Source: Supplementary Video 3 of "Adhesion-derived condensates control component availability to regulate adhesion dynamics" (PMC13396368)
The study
The authors follow TNS1, an adaptor linking integrins to the actin cytoskeleton, in cultured human osteosarcoma cells (U2OS). TNS1 is a component of focal adhesions (cell-matrix contact sites). In earlier work the authors also noticed TNS1 in bodies they call condensates, and here they study their nature and behaviour.

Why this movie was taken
It is part of the basic description of TNS1 in living cells, with no drug treatment mentioned. The cell is most likely from the U2OS line with doxycycline-inducible GFP-TNS1; the substrate is not stated for this movie. Single panel, one channel, showing part of a cell. Colour appears to code GFP-TNS1 intensity (dark blue/purple low, orange to white high); no colour key is printed. Probably spinning disk confocal. The printed clock runs from 0 to 60 min over 21 frames, so about 3 min per frame. Scale bar 10 µm.

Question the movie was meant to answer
How does the GFP-TNS1 signal in focal adhesions and in condensates change over time, and are the two related in any way?

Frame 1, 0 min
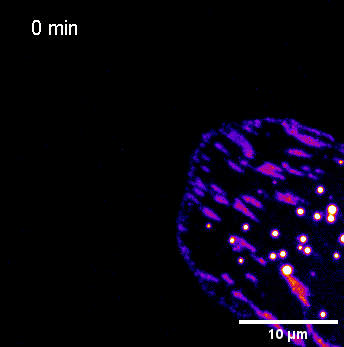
TNS1 couples the cell's grip to its engine: in other work it binds β-integrin tails through its PTB domain and actin through other regions, and it becomes enriched as adhesions mature. Adhesions normally start as small clusters beneath a protruding edge, then elongate under actomyosin pull or disassemble, exchanging their proteins with the cytosol throughout. The movie asks whether GFP-TNS1 in condensates, bodies thought to concentrate protein without a membrane, rises and falls in relation to this adhesion pool.

At the start, both pools coexist in one spread cell. Small, faint adhesions line the convex margin, probably young ones under a lamella, while longer, TNS1-richer adhesions lie behind them, mostly sharing an oblique axis that suggests pull from aligned actin bundles. About twenty compact, round condensates, up to roughly 1 µm across, sit deeper in the cell and hold GFP-TNS1 far more densely than most adhesions. Their roundness fits liquid-like bodies but does not prove it, and induced expression may favour their formation.

Most condensates stand apart from adhesions, but a large one caps the end of the strongest wedge-shaped adhesion and a smaller one touches another. That contact could mean exchange, or just overlap; a single frame cannot distinguish them, nor show whether the edge is advancing.

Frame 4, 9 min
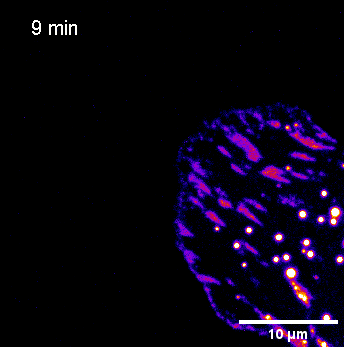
The cell is remodelling its grip as its margin advances, and GFP-TNS1 is concentrating into compact spots at several adhesions. The upper and upper-left margin moves outward by over 1 µm, and adhesions at the left edge enlarge, probably maturing under actomyosin pull. Deeper adhesions disassemble: one beside the condensate field fades to a diffuse patch, and several small ones toward the lower margin nearly vanish.

The strongest wedge-shaped adhesion narrows and becomes studded with dense puncta, clear from 6 min. Other puncta appear or intensify at the ends of adhesions near the upper margin and beside the broad central one. Locally crowded TNS1 may be nucleating condensates there, though unseen cytosolic droplets settling nearby could look similar. The condensate touching a small adhesion also enlarges as that adhesion thins, suggesting transfer, but some isolated condensates brighten slightly too, so cytosolic supply or a focus shift may contribute. The fading patch leaves no obvious condensate, so adhesion loss need not produce one locally.

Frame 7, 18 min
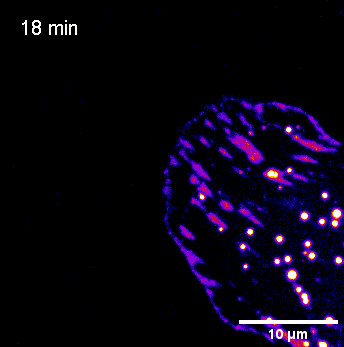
The cell is converting some adhesions into condensates, strengthening the link between the two pools. In the broad central adhesion, GFP-TNS1 gathers into a dense core by 12 min and a compact double body by 15 min, inside the persisting adhesion; this favours local condensation over a droplet drifting in. The wedge-shaped adhesion has largely dissolved into a short row of round bodies, and another condensate emerges at a left-side adhesion between 12 and 15 min. Loss of integrin or actin anchorage could free TNS1 to self-associate, but that is a guess.

The fate is selective: the large upper adhesion stays smooth, and the diffuse patch fades without a condensate. The condensate beside the thinning small adhesion shifts along it but does not keep growing, weakening my earlier suggestion of transfer. Near the upper margin, one condensate grows while its neighbour and an adjacent adhesion fade, so droplet-to-droplet exchange is also possible.

Meanwhile the left margin advances up to nearly 2 µm past stationary adhesions, mostly between 9 and 15 min, and new elongated ones form at the upper left.

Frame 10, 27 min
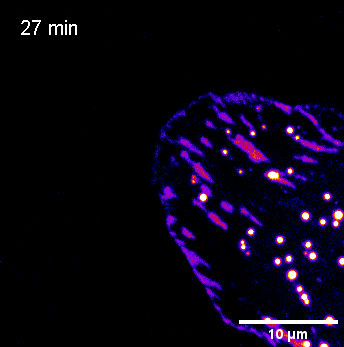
Conversion of adhesion to condensate now plays out whole in a single structure. A small isolated adhesion beside the large smooth one thins by 21 min, holds a dense core by 24 min, and by 27 min is a lone round condensate with almost no adhesion left. Its summed GFP-TNS1 signal stays level to 24 min while its outline collapses, so TNS1 gathering in place explains this better than a drifting droplet; a rise of about a quarter at 27 min suggests some cytosolic supply too. Similar bodies sharpen at the ends of several neighbouring adhesions, and the left-side condensate enlarges as the adhesion touching it shrinks, suggesting local supply.

Condensates are not all fixed. A small free droplet below the field wanders about 1.3–1.5 µm per 3-min step. The one capping a lower-left adhesion disappears between 21 and 24 min just as a second droplet joins another free one about 2.3 µm away, probably by moving there. Small free droplets then cluster without clearly fusing.

The upper-left margin advances roughly 2 µm and adhesions grow at the left edge, so the conversion accompanies protrusion. The large adhesion still resists, perhaps because its integrin and actin links hold.

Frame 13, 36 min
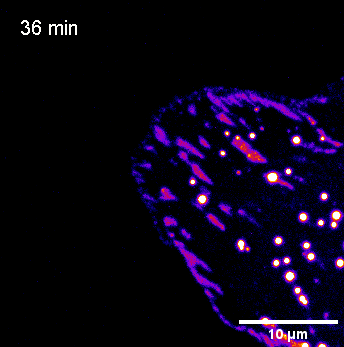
The condensates now behave more like liquids: neighbouring bodies coalesce, and an elongated one rounds up. Near the upper margin, two condensates become one larger round body by 30 min. In the free cluster, a round droplet that had stood about 1.3 µm from a touching pair joins it between 33 and 36 min; the three become a single, still slightly elongated body of about their combined area, while a small satellite stays separate. The dense core of the broad central adhesion relaxes from oval to round as its tail shortens, as surface tension would predict.

Adhesion-to-condensate conversion continues. A paired punctum at the left resolves into one round condensate, and the larger one nearby grows as its flanking adhesion fades, again suggesting local supply. The large smooth adhesion, which I called resistant, gains a dense punctum at its outer end by 33 min but otherwise persists. Two other adhesions fade without leaving an obvious condensate.

Meanwhile the left margin advances about 2 µm, with small new adhesions beneath it and a larger one by 33 min, so the cell assembles adhesions while TNS1 condenses in older ones.

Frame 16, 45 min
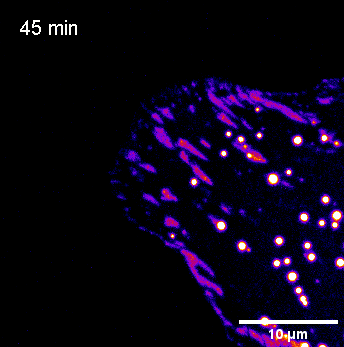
The condensates now prove mobile even when large. The large left-side condensate holds its place through 42 min, then is gone at 45 min, while one of nearly the same size and signal sits on a previously smooth adhesion about 3 µm away. Relocation and docking fits better than dissolution plus an equally large new body within 3 min, but the move itself falls between frames. An incoming droplet can therefore mimic conversion.

The adhesion I called resistant is converting piecemeal: its outer punctum becomes a round condensate by 39 min, two more dense spots sharpen inside it, and the outer half thins while the inner half persists. The broad central adhesion's tail also nearly empties beside its condensate. The merged free droplet rounds up, as a liquid would, whereas a faint small condensate fades away.

The left margin advances about 2 µm, and young adhesions enlarge behind it, largely free of condensates, suggesting that condensation favours older adhesions.

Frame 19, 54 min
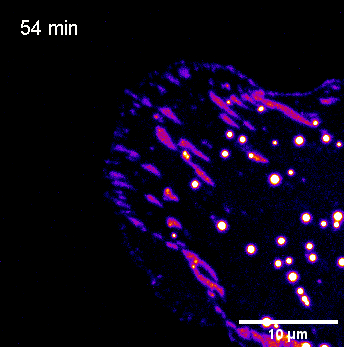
Adhesions behind the edge keep collapsing into condensates while the cell spreads outward. In a small adhesion with no droplet nearby, GFP-TNS1 brightens step by step into a dense core by 51 min and a double punctum by 54 min, as the signal around it falls; this is strong evidence for condensation in place. The long upper adhesion forms a round body at its inner tip, another swells beside its outer part, and the adhesion tail beside the left-of-centre condensate nearly vanishes. One small young adhesion near the upper left also shrinks to a brighter spot, so the preference for older adhesions is not absolute.

Adhesions are not the only supply. The condensate left by the small isolated adhesion keeps growing long after that adhesion vanished, while an inner-field condensate stays steady, so cytosolic TNS1 probably feeds it.

A free condensate drifts about 1.7 µm inward frame by frame while dimming. Another absorbs its small satellite and shifts by almost 1 µm. One sizeable condensate vanishes by 48 min without its neighbours growing to match, so it probably dissolved or left focus.

After 48 min, a faint new lamella extends roughly 4 µm past the forked lower-left adhesion, while small elongated adhesions assemble along the left margin, probably under fresh actin-driven protrusion.

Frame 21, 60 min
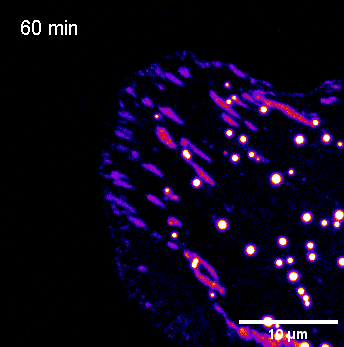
The cell ends the hour still turning adhesion TNS1 into condensates while it spreads. In the forked lower-left adhesion, two faint puncta brighten by 57 min and become one elongated dense body by 60 min, probably by growing until they meet. No incoming droplet is seen, favouring condensation in place, though most of the fork persists. The small adhesion with the double punctum follows the same course. Two others show the loss side: a bent adhesion thins between dense spots at its ends, and the large adhesion I called resistant fades to a faint tail holding a second small punctum beside its condensate.

Condensates remain dynamic: one shifts about 1 µm inward, leaving a faint spot, and a small free one vanishes by 57 min. The inner end of the row left by the wedge-shaped adhesion, elongated at 54 min, stands out again as two touching droplets; they have stayed a pair since 18 min, so contact does not guarantee rapid fusion.

The lower-left lamella advances another 2 µm or so, and new adhesions elongate at the upper left. The two pools are thus linked, mostly adhesion to condensate here, though released TNS1 could also resupply new adhesions, which this movie cannot trace.

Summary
TNS1 couples integrin adhesions to actin (known from other work). In this cell, GFP-TNS1 occupies two pools: elongated adhesions, and denser, round condensates deeper in the cell. Over 60 min the left margin advances nearly 8 µm and the upper margin roughly 3–7 µm, with new adhesions forming and enlarging beneath them, while many adhesions further back lose TNS1. In several of these, TNS1 gathers into dense puncta that become condensates. The wedge-shaped adhesion becomes a row of round bodies by 18 min, the broad central one develops a dense core at 12–15 min, and a small isolated one is replaced by a condensate between 18 and 27 min. The large smooth adhesion follows piecemeal from 33 min, leaving a small remnant by 60 min. Other adhesions fade without a visible condensate. Some condensates merge and round up (27–39 min), move or disappear, whereas much of the inner field stays in place. Because TNS1 is the only marker, its loss need not mean the whole adhesion disassembled.

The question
The movie answers partly. Adhesion TNS1 rises in young adhesions and falls in many older ones, while condensates appear, grow, coalesce and sometimes vanish. The pools are clearly related in place and time: dense bodies arise within adhesions as the surrounding signal falls (0–18 min wedge, 18–27 min isolated adhesion, 36–60 min large adhesion, 48–60 min small adhesion with the double punctum; the forked adhesion condenses at 54–60 min but largely persists). This favours adhesion-to-condensate conversion, as reported for p130Cas droplets that emerge from adhesions (PMC12201949). It is not simple redistribution, however. Displayed GFP-TNS1 signal rises by about two thirds over the hour, the brightest condensate area more than doubles while total adhesion area does not shrink, and the condensate left by the isolated adhesion keeps growing after the adhesion has gone. Cytosolic or newly made TNS1 probably contributes; the brightest bodies are saturated, so exact amounts cannot be balanced. Condensates can also relocate, as probably happened at 42–45 min, and so mimic conversion. Return of TNS1 from condensates to new adhesions is untested.

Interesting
First, long adhesions break into several beads along their axis (wedge by 18 min, large adhesion at 45 min). TNS1 may detach from its anchored scaffold and bead up, as a dewetting liquid would. Confidence is moderate for the pattern, low for the mechanism. Faster imaging with labelled integrin, paxillin and actin would show which components leave first.

Second, fusion is uneven: some bodies, near adhesions and free, merge within minutes, yet an adjacent pair in the inner field stays separate for the hour, and two droplets of the wedge-derived row stay distinct from 18 min. Older condensates may stiffen, or be held apart by cytoskeleton or different heights. Confidence is high that they remain distinct, low on cause. FRAP by condensate age, z-stacks and actin disruption could distinguish these.

Third, condensates form mostly behind the advancing edge, though one small young adhesion shrank to a spot. Falling tension or adhesion ageing could trigger condensation; the related tensin 3 condenses more on soft substrates, depending on its binding to talin (PMC12637021). Confidence is moderate for the bias, low for the trigger. Tension sensors, ROCK inhibition and photoconvertible TNS1 would test trigger and recycling.

